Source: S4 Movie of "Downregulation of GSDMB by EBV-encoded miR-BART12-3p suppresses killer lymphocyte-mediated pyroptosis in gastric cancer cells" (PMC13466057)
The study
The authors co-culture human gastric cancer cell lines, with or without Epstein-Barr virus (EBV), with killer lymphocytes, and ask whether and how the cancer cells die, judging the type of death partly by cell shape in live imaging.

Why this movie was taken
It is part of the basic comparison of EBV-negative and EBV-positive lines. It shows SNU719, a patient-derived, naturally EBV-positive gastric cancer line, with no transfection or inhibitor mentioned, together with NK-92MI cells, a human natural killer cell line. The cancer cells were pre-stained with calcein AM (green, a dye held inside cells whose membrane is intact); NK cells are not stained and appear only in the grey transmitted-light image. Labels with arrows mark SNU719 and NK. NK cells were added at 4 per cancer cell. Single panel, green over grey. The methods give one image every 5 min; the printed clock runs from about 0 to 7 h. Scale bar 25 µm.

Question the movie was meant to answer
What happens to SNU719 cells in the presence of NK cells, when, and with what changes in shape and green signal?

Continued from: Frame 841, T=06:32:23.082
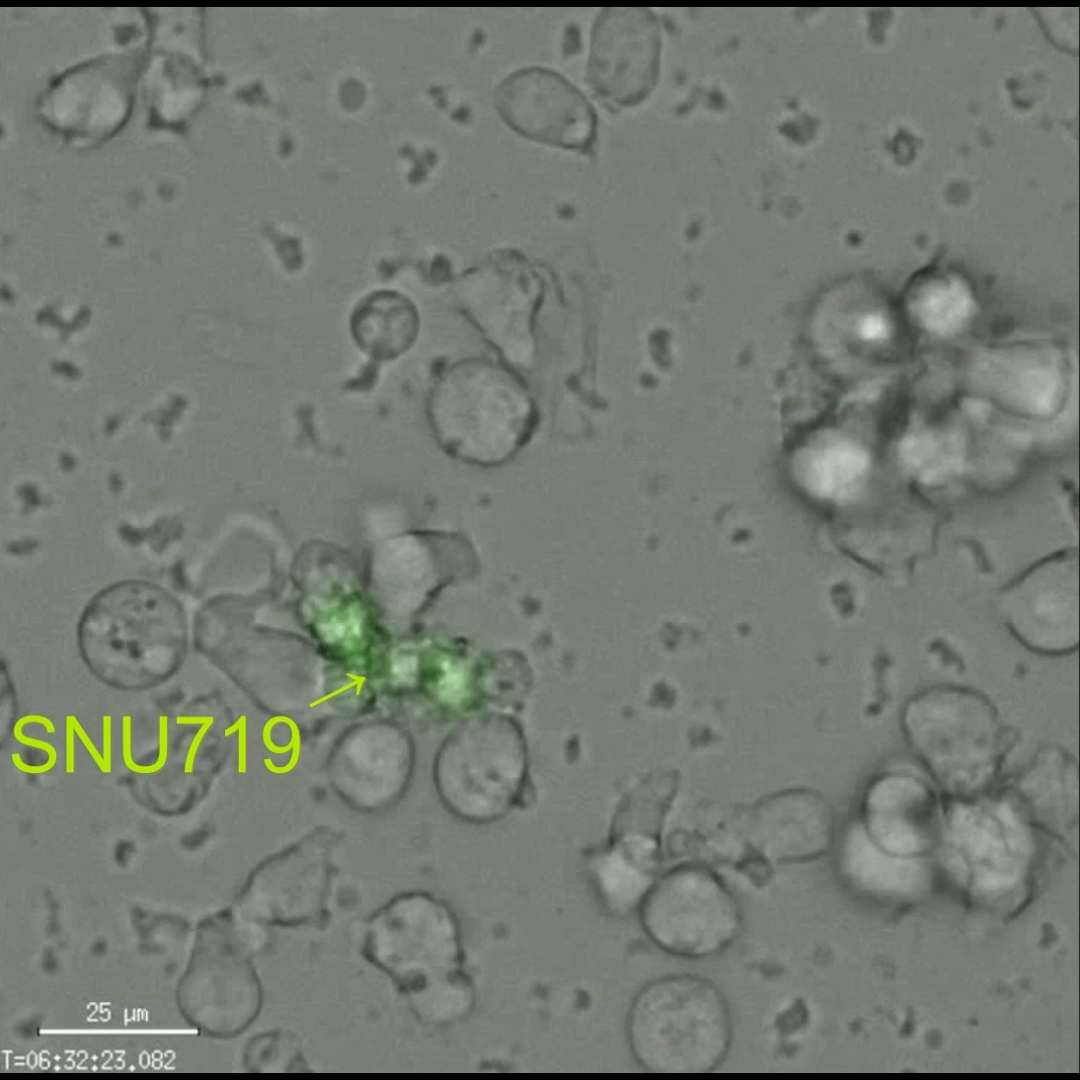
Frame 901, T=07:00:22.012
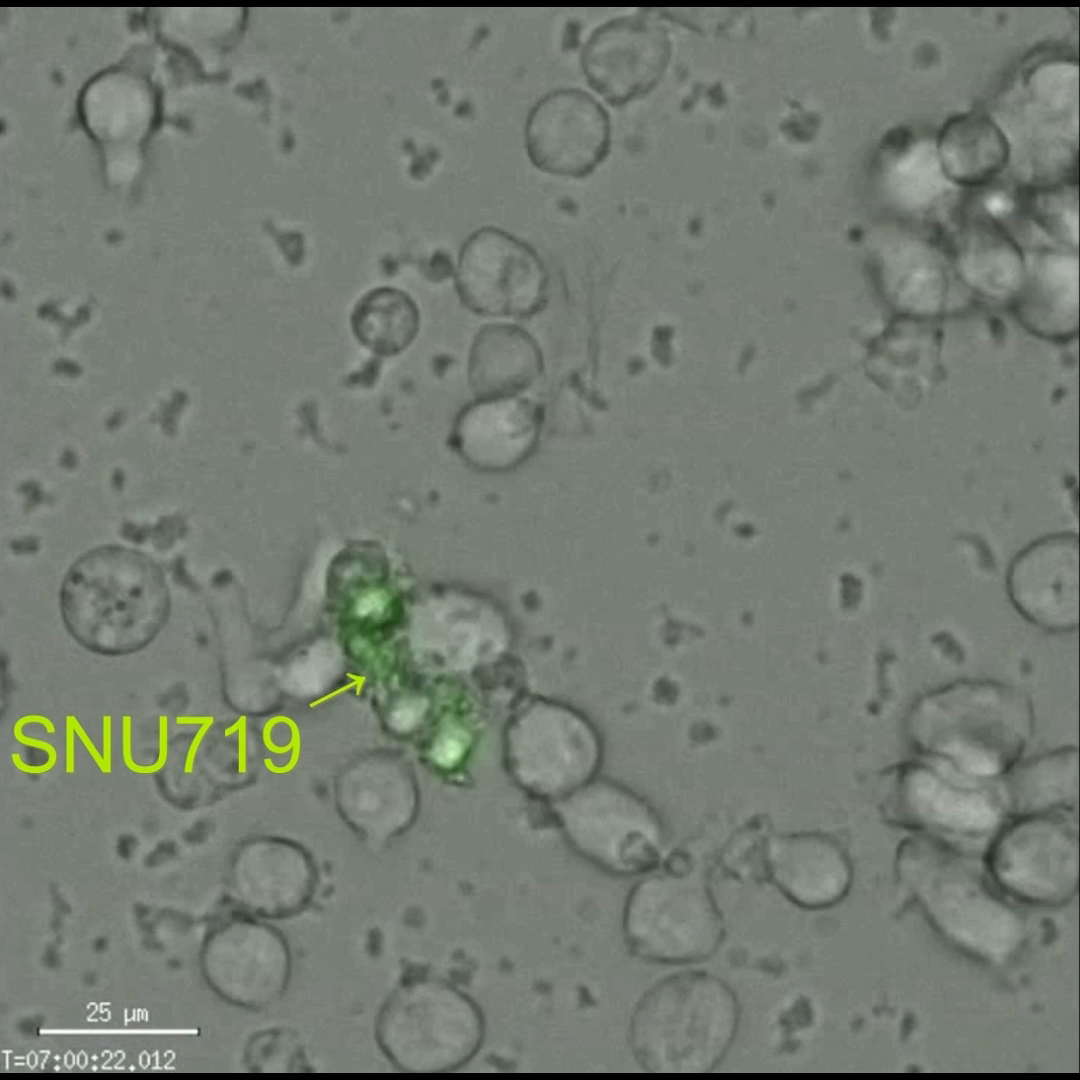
By seven hours none of the four SNU719 cells has recovered, and their remains persist as a beaded string that still holds calcein. Total dye is no lower than when the second pair began to break up, so many pieces are still sealed, which favours apoptosis over primary lysis. The dye-free granular body at the string's edge probably was never part of a cancer cell, since an unstained body of that kind sat on the first pair before it died. The string swings from lying across to diagonal mostly between 6:48 and 6:52, probably tugged by NK cells.

NK cells stay on the dead targets. One draws in a narrow extension by 6:40, rounds against the fragments, then spreads beside them. The thin-walled bulge is gone by 6:36, which supports an NK protrusion over a lasting balloon.

Away from the targets, one unstained cell about 16 µm wide is replaced by two smaller touching cells between 6:48 and 6:52, probably an NK-92MI division, while the large clump drifts and reshuffles.

Death came in two waves, near 2:10 and 6:15, but without caspase or membrane-entry markers its type rests on shape and calcein alone.

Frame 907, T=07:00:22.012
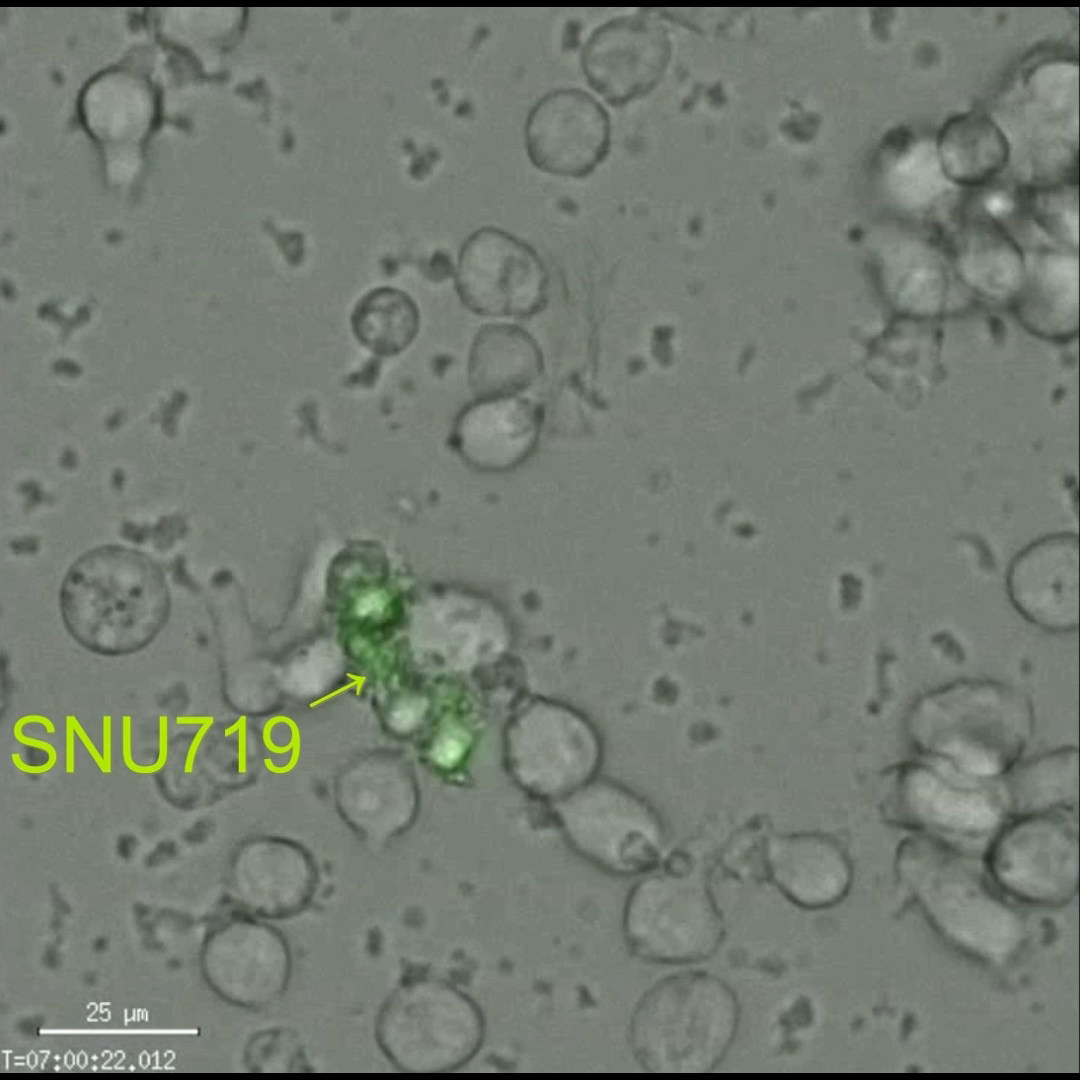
No biological time passes here: the clock stays at seven hours, and the SNU719 fragments and every NK cell hold exactly the same shape and position. This is the final exposure held, so the stillness does not mean that the NK cells have stopped moving or that the calcein-holding remains have become stable.

The end state therefore stands. All four SNU719 cells have broken into a beaded, partly dye-filled string, with unstained, presumed NK cells still against it. Fragmentation into pieces that keep calcein fits apoptosis better than early rupture. Some of the first pair's fragments probably leaked later, at about 3:28, but the second pair's pieces show no net loss so far. The hours of delay before the second pair died show that nearby NK cells did not kill at once, but this movie cannot say whether recognition, activation or accumulated damage set the timing. With four cells and no NK-free control in view, that the NK cells caused these deaths remains an inference from contact and timing.

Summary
NK-92MI cells crawl, touch and sometimes kill SNU719 cells, whose trapped calcein reports an intact membrane. For the first 1.5 h, NK cells made only brief or unclear contacts, and all four cancer cells stayed smooth and dye-filled (0:00, 1:08), dimming steadily together. An NK cell lay over the lower pair by 1:44 and reached its far side by 1:56; the pair roughened by 2:04, blebbed by 2:16 and broke into calcein-holding beads by about 2:32. At 3:28 those remains broke up further, with a small step of dye loss and release of a dye-holding sphere. The upper pair stayed smooth-edged and dye-filled beside NK cells from about 3:44. An NK cell then pushed through its junction (5:36–5:48), and it collapsed into beads between 6:04 and 6:20. At 7:00 a partly dye-filled string of fragments remained beside NK cells. Granzymes or death receptors probably activated caspases, and cortical contraction then broke the cells apart, but no molecule was measured. Meanwhile, many NK cells aggregated, and some probably divided.

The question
The movie answers partly. All four SNU719 cells die beside NK cells, in two waves near 2:10 and 6:15. Each pair goes from smooth to lumpy to beaded; 1:08, 2:24 and 7:00 show this best. Neither pair empties while fragmenting: the lower pair's calcein stays near 0.6 of the living pair's, and the total does not fall when the upper pair collapses. No large balloon forms. In the study's movie of EBV-negative AGS cells, by contrast, cells grow large dye-filled balloons, and one followed cell lost half its dye within five minutes; SNU719 cells made to express GSDMB isoform 3 also balloon. The shapes here therefore favour apoptosis, with late secondary necrosis of some fragments. This fits a report that SNU719 has almost no GSDME, a caspase-3-activated pore protein [PMC12735423]. The pale bodies near the remains are probably an NK cell and a small unstained body present before death. Four cells, with no NK-free control, caspase readout or membrane-entry dye, cannot prove the death type or that NK cells caused it.

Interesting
1. Each SNU719 pair died some 20–30 minutes after an NK cell crossed it, although NK cells had sat beside the second pair for about two hours. Passage through the junction may deliver a better hit, or damage may add up: cytotoxic T cells can kill tumour cells by serial sublethal hits, with three hits at decay intervals under 50 minutes separating death from survival [PMC8410835]. Confidence is low with two pairs; granzyme and caspase reporters with calcium imaging, in isolated and paired cells, would help separate these.

2. The upper SNU719 pair carried dye-excluding, vacuole-like spots from the first minutes, and they became clearer over hours. Their early presence argues against NK attack as their origin; they could be endosomes, lipid droplets or vacuoles from handling. I am fairly sure the spots are real. Organelle markers and an NK-free control would test whether they grow with attack.

3. The first pair's fragments stayed partly calcein-filled for hours, apart from the loss at 3:28, with no clear engulfment by neighbours. Slow secondary necrosis and persistent apoptotic bodies could affect how dead tumour cells are sensed. Confidence is moderate; annexin V with a membrane-impermeant DNA dye, plus macrophages added to the culture, would test sealing and clearance.

